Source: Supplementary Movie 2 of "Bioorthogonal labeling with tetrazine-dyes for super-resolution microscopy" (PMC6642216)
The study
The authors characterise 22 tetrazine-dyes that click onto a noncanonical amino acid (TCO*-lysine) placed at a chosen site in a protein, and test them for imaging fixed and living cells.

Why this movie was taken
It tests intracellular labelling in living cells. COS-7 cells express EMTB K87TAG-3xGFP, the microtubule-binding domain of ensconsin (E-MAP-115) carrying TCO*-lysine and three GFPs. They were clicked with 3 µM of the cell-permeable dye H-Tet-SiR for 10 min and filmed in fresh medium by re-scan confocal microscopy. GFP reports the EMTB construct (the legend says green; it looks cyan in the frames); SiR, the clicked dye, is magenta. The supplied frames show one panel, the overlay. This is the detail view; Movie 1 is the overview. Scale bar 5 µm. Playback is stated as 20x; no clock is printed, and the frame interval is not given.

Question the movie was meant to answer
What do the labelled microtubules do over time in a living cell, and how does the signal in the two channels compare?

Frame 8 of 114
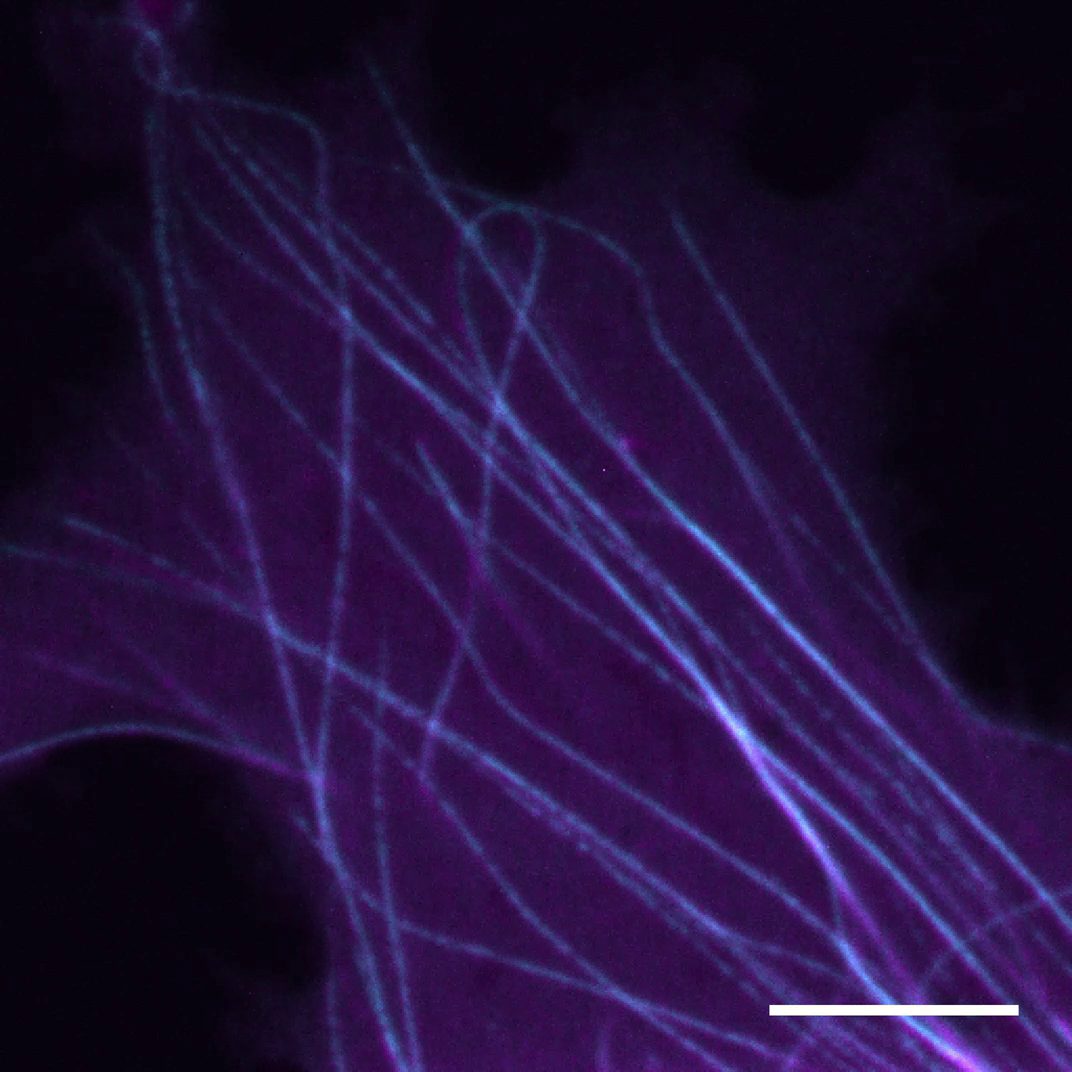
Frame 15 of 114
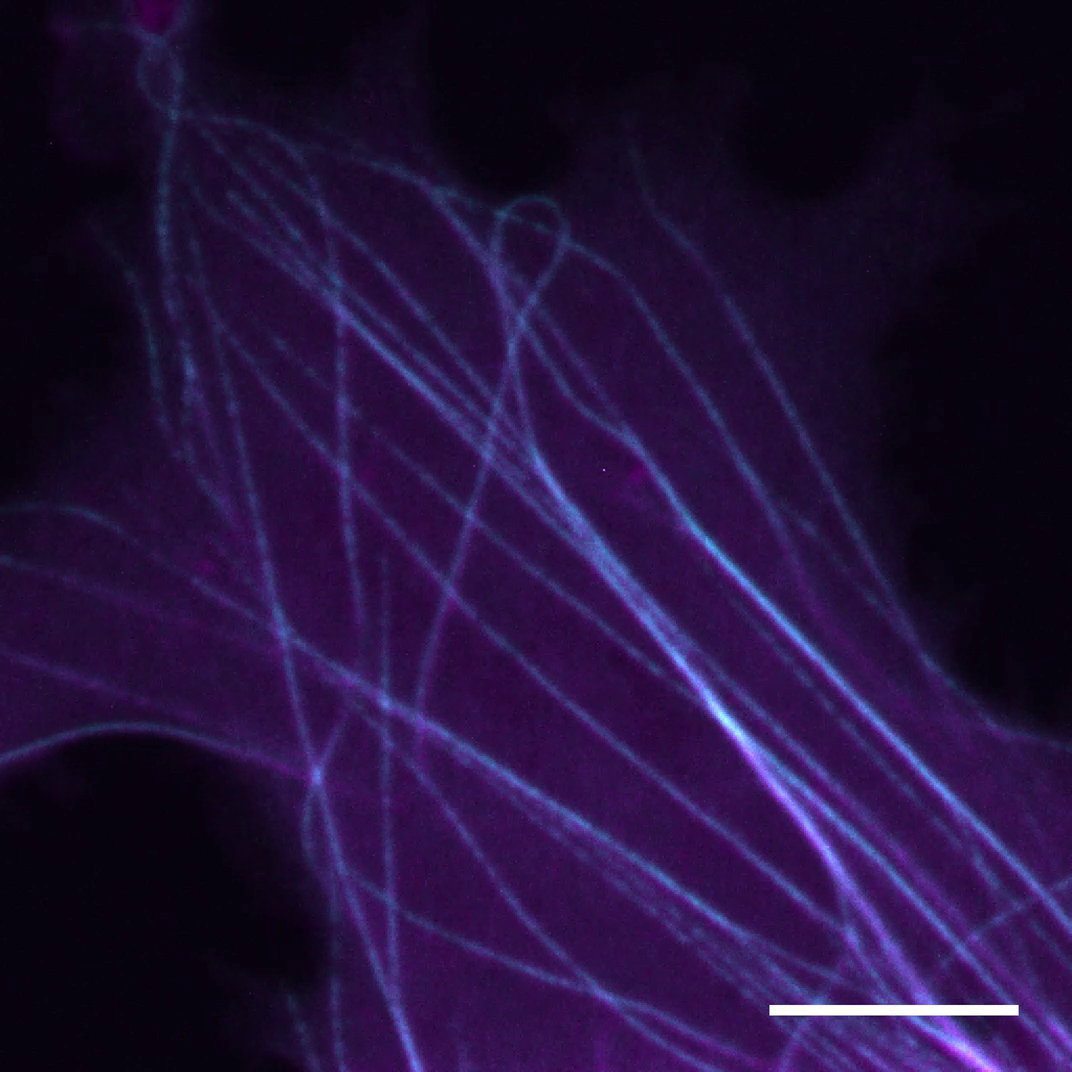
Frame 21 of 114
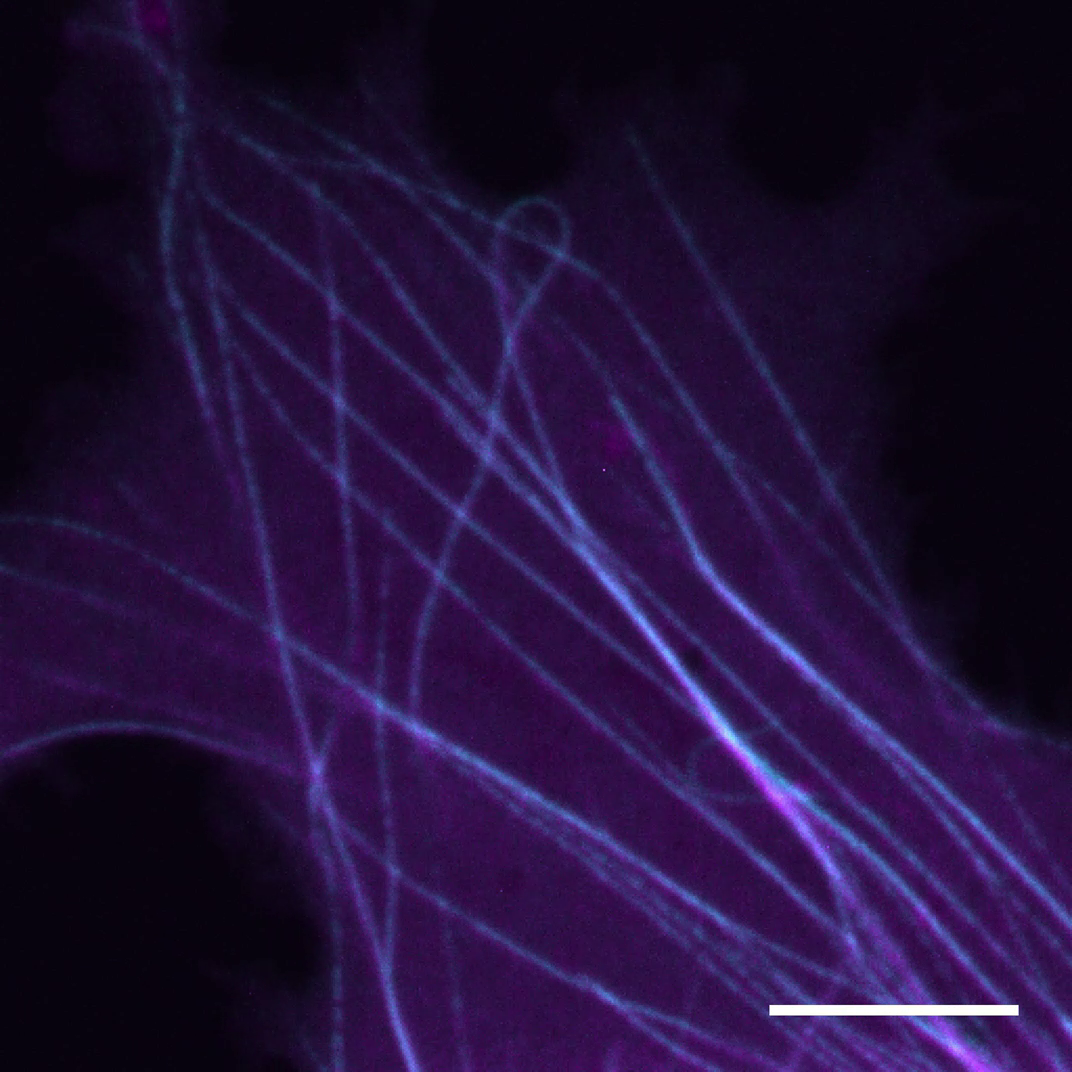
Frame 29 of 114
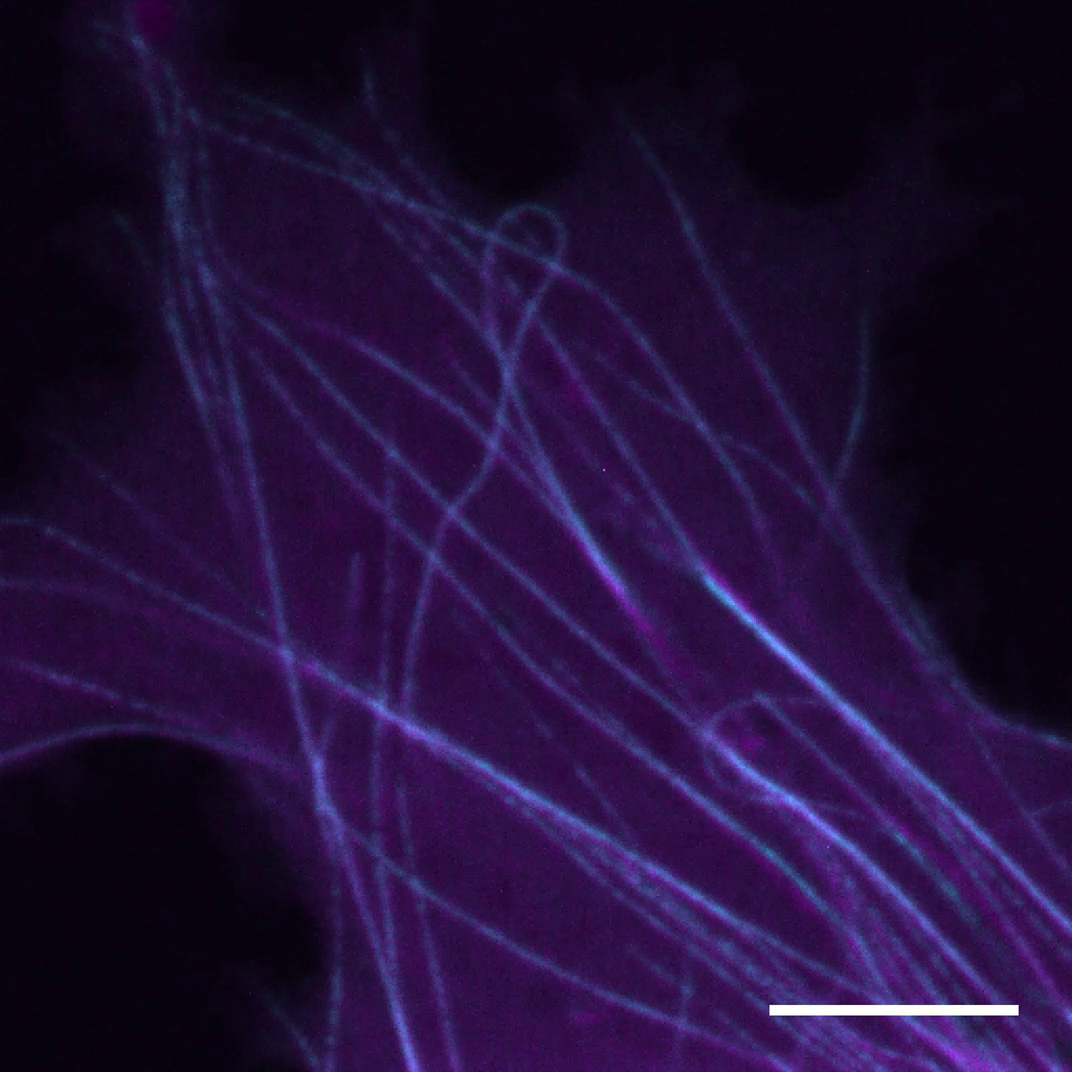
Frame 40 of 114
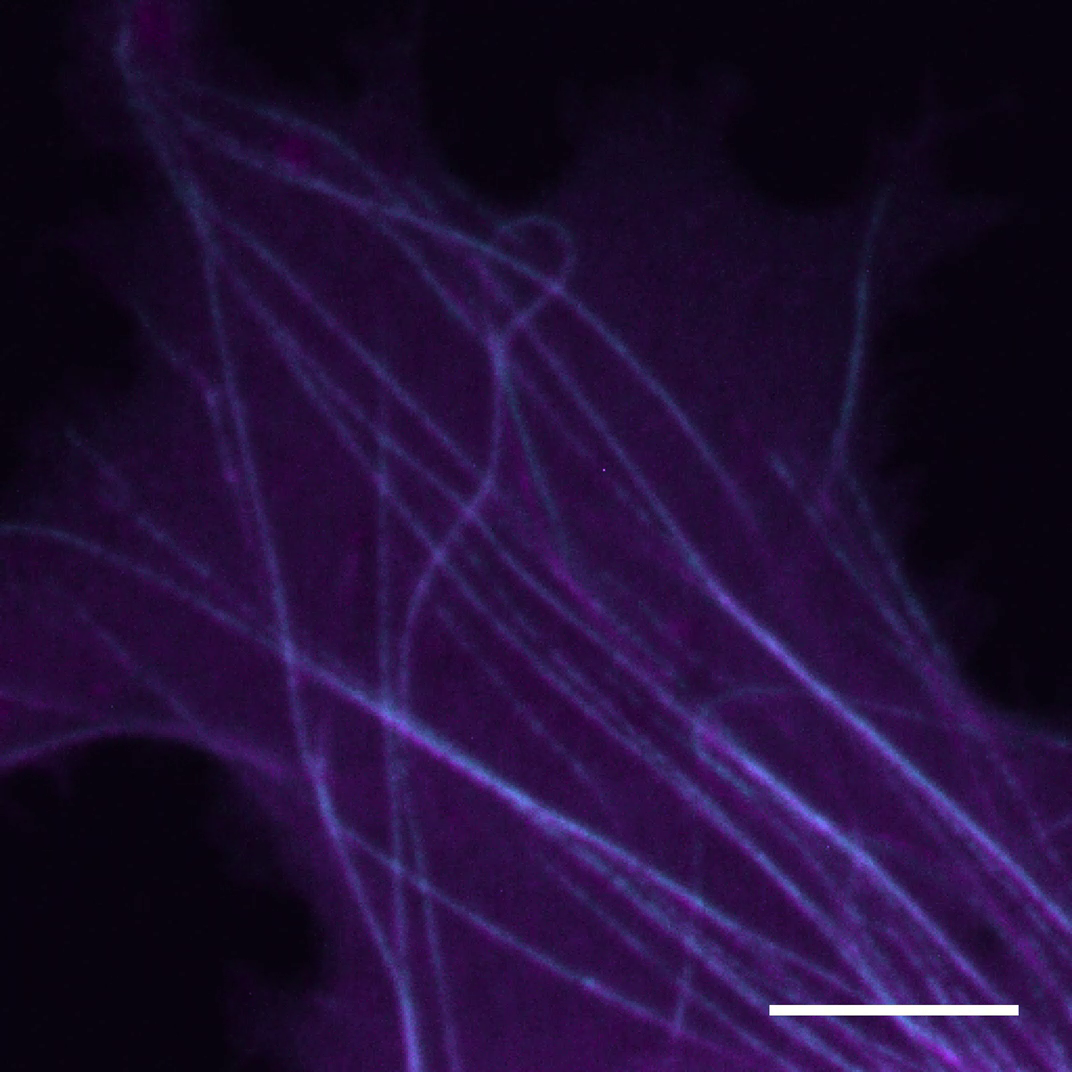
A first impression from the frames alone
An SiR-only spot sits at the site where the bundle buckles, loops and then comes apart. In the close-ups an SiR-rich, GFP-poor spot lies against the bundle in frames 17-20, exactly where a filament first bows out (20-21). It remains beside the loop base in frames 23-26, lies inside or at the apex of the hook in 29-33, and moves off outward by 36-39. The bundle's middle stretch is lost over frames 26-29. The notes link a spot to pinching of the older loop, but not to the birth of this one. A motor-driven organelle wedged between bundled filaments could push one out sideways or pull on it. Two loop deformations with a spot beside them make cargo-driven bending worth testing, although the spot may simply stall at an obstacle the bend has already made.

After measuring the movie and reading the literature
A dye-bright organelle waits where microtubules loop
A moving, organelle-like dye spot already sat beside a microtubule bundle about ten frames before a filament looped out of it, but the loop bulged on the far side about 2 µm away, and only one of three such spots followed in this one cell was closely tied to a bend, so cause is not shown.

First, what could not be tested: no motor was inhibited, the organelle was not labelled, and this is one cell. Of three dye-bright, GFP-dark spots followed in it, one was closely tied to a bend, one (the spot in question) is ambiguous and one was not. Cause is therefore open.

The spot is real. Split channels show a compact SiR-bright body that moves independently of the filaments and, in clear frames, lies on a hole in the diffuse GFP (frame 26: SiR 93 against 54, GFP 3 against 14). A volume that excludes cytosolic GFP and holds dye is most simply a vesicle; that identity is inferred. SiR is recorded slightly before GFP, so some magenta on the moving bundle in frames 26-28 is a timing fringe, but that cannot make a GFP hole.

The timing needs correcting. The spot is at the bundle's fork by frame 9, not 17, and shuttles there for about ten frames while the bundle stays straight. The loop begins in frames 19-20. Its first arc passes over the spot, on the right, yet the loop bulges on the left, 2.2 µm away. The spot reaches the hook only in frames 29-31, at 0.7-0.85 µm, then leaves. The bundle kinks and fades after the loop exists, so its breakdown did not start the loop.

The reader's refutation test, curvature before arrival, is thus not met, but precedence is weak evidence: ten frames of presence without bending and a far-side bulge fit a vesicle stalled at a fork of a bundle under its own sliding or compressive force. Proximity says little, since 34-50% of filament pixels lie within 2.2 µm of such a detection.

The other two spots disagree. Beside the second, a filament bows from nearly straight to 0.7 µm over frames 12-20 with the hole 0.3-0.55 µm inside the curve, though which came first is unresolved and the filament has a moving free end. Beside the third, 0.36-0.93 µm away over frames 74-104, filaments stay nearly straight. An automated curvature test found no enrichment but failed its positive controls.

Movie 1 shows loops without a comparable spot in the regions viewed; Movie 3 cannot test it. Fig. 9, Supplementary Fig. 12a and the text use these movies for growth and shrinkage only. Active bending of microtubules is established. This is at most a suggestive further case.

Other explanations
1. Motors on the organelle bend or push the filament (about 25%). Needs a motor perturbation and many cells: neither can be run here. FOR: precedence; first arc over the hole; second spot, 1 of 3, where filament sagitta goes from 1-4 px (f6-11, f13) through 8 px (f12) and 10 px (f14) to 34 px = 0.7 µm (f20) with the hole 13-27 px (0.3-0.55 µm) on the concave side. AGAINST: far-side bulge in the named event; third spot without bending at equal distance (frames 90-96, 18-23 px); after frame 20 the second filament is gone from the bend, so shortening or sliding of its free end, visible in frames 19-20, could also produce the hook.
2. The spot is caught by an existing bend (about 10%). Against it for onset (spot at fork by frame 9); fits frames 29-32.
3. Lagged or defocused image of the bundle (about 5%). The GFP hole and independent motion exclude it for the spot; it explains some magenta bundle in 26-28.
4. Bundle disassembly frees the filament. The middle is lost at 24-29, after the loop at 20, so not the trigger.

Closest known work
Nearest opened: PMC11697242, microtubule curvature in fixed fibroblasts. Same: attributes bends and buckles in cells to non-thermal forces, cites dynamic buckling in COS-7, and proposes motors, crosslinkers or crossings as anchors. Differs: fixed cells, no organelle followed. Left as new: only a live example of a moving SiR-positive body beside a bend, 1 clear and 1 ambiguous of 3.
PMC3927719 (opened): review of dynein exerting force between microtubule and vesicle or cortex. Differs: no loop beside a vesicle in passages read.
PMC9730755 (abstract only): kinesin clusters bend microtubule bundles in vitro; no organelle.
PMC3069964 (abstract only): spring-like motion of melanosomes across their track; filament shape not followed.
PMC12203430 (abstract only): non-specific proteome labelling by tetrazines, a possible source of SiR-only spots.
Classic papers on motor-driven bending and compressive buckling, recalled but not found by search, remain leads only.

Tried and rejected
Against the cargo reading: whole-movie curvature near SiR spots was not enriched (fraction of high-curvature ridge 0.43 at lag 0 against 0.47 for all ridges; lags +3 to +20 slightly higher at 0.44-0.46, drifting with time). But the metric failed its positive controls (of four known loops one stood out, two did not, one gave no pixels), so it counts neither for nor against. Third-spot sagitta test, same ridge-tracing method as for spot 2, came out negative; the same kind of measurement did detect the 34 px bow of spot 2. Its chord moves with the hole and the trace can switch filament, so values are bounds, not a track. A regression residual for SiR-only signal was dominated by the bright bundle, replaced by a ratio image. Rejected: lagged-image-only; spot arriving with the loop's birth; spot exactly at the bulge. In a check, hole positions before frame 14 are noise-level, so whether spot 2 or its bend came first is unresolved.

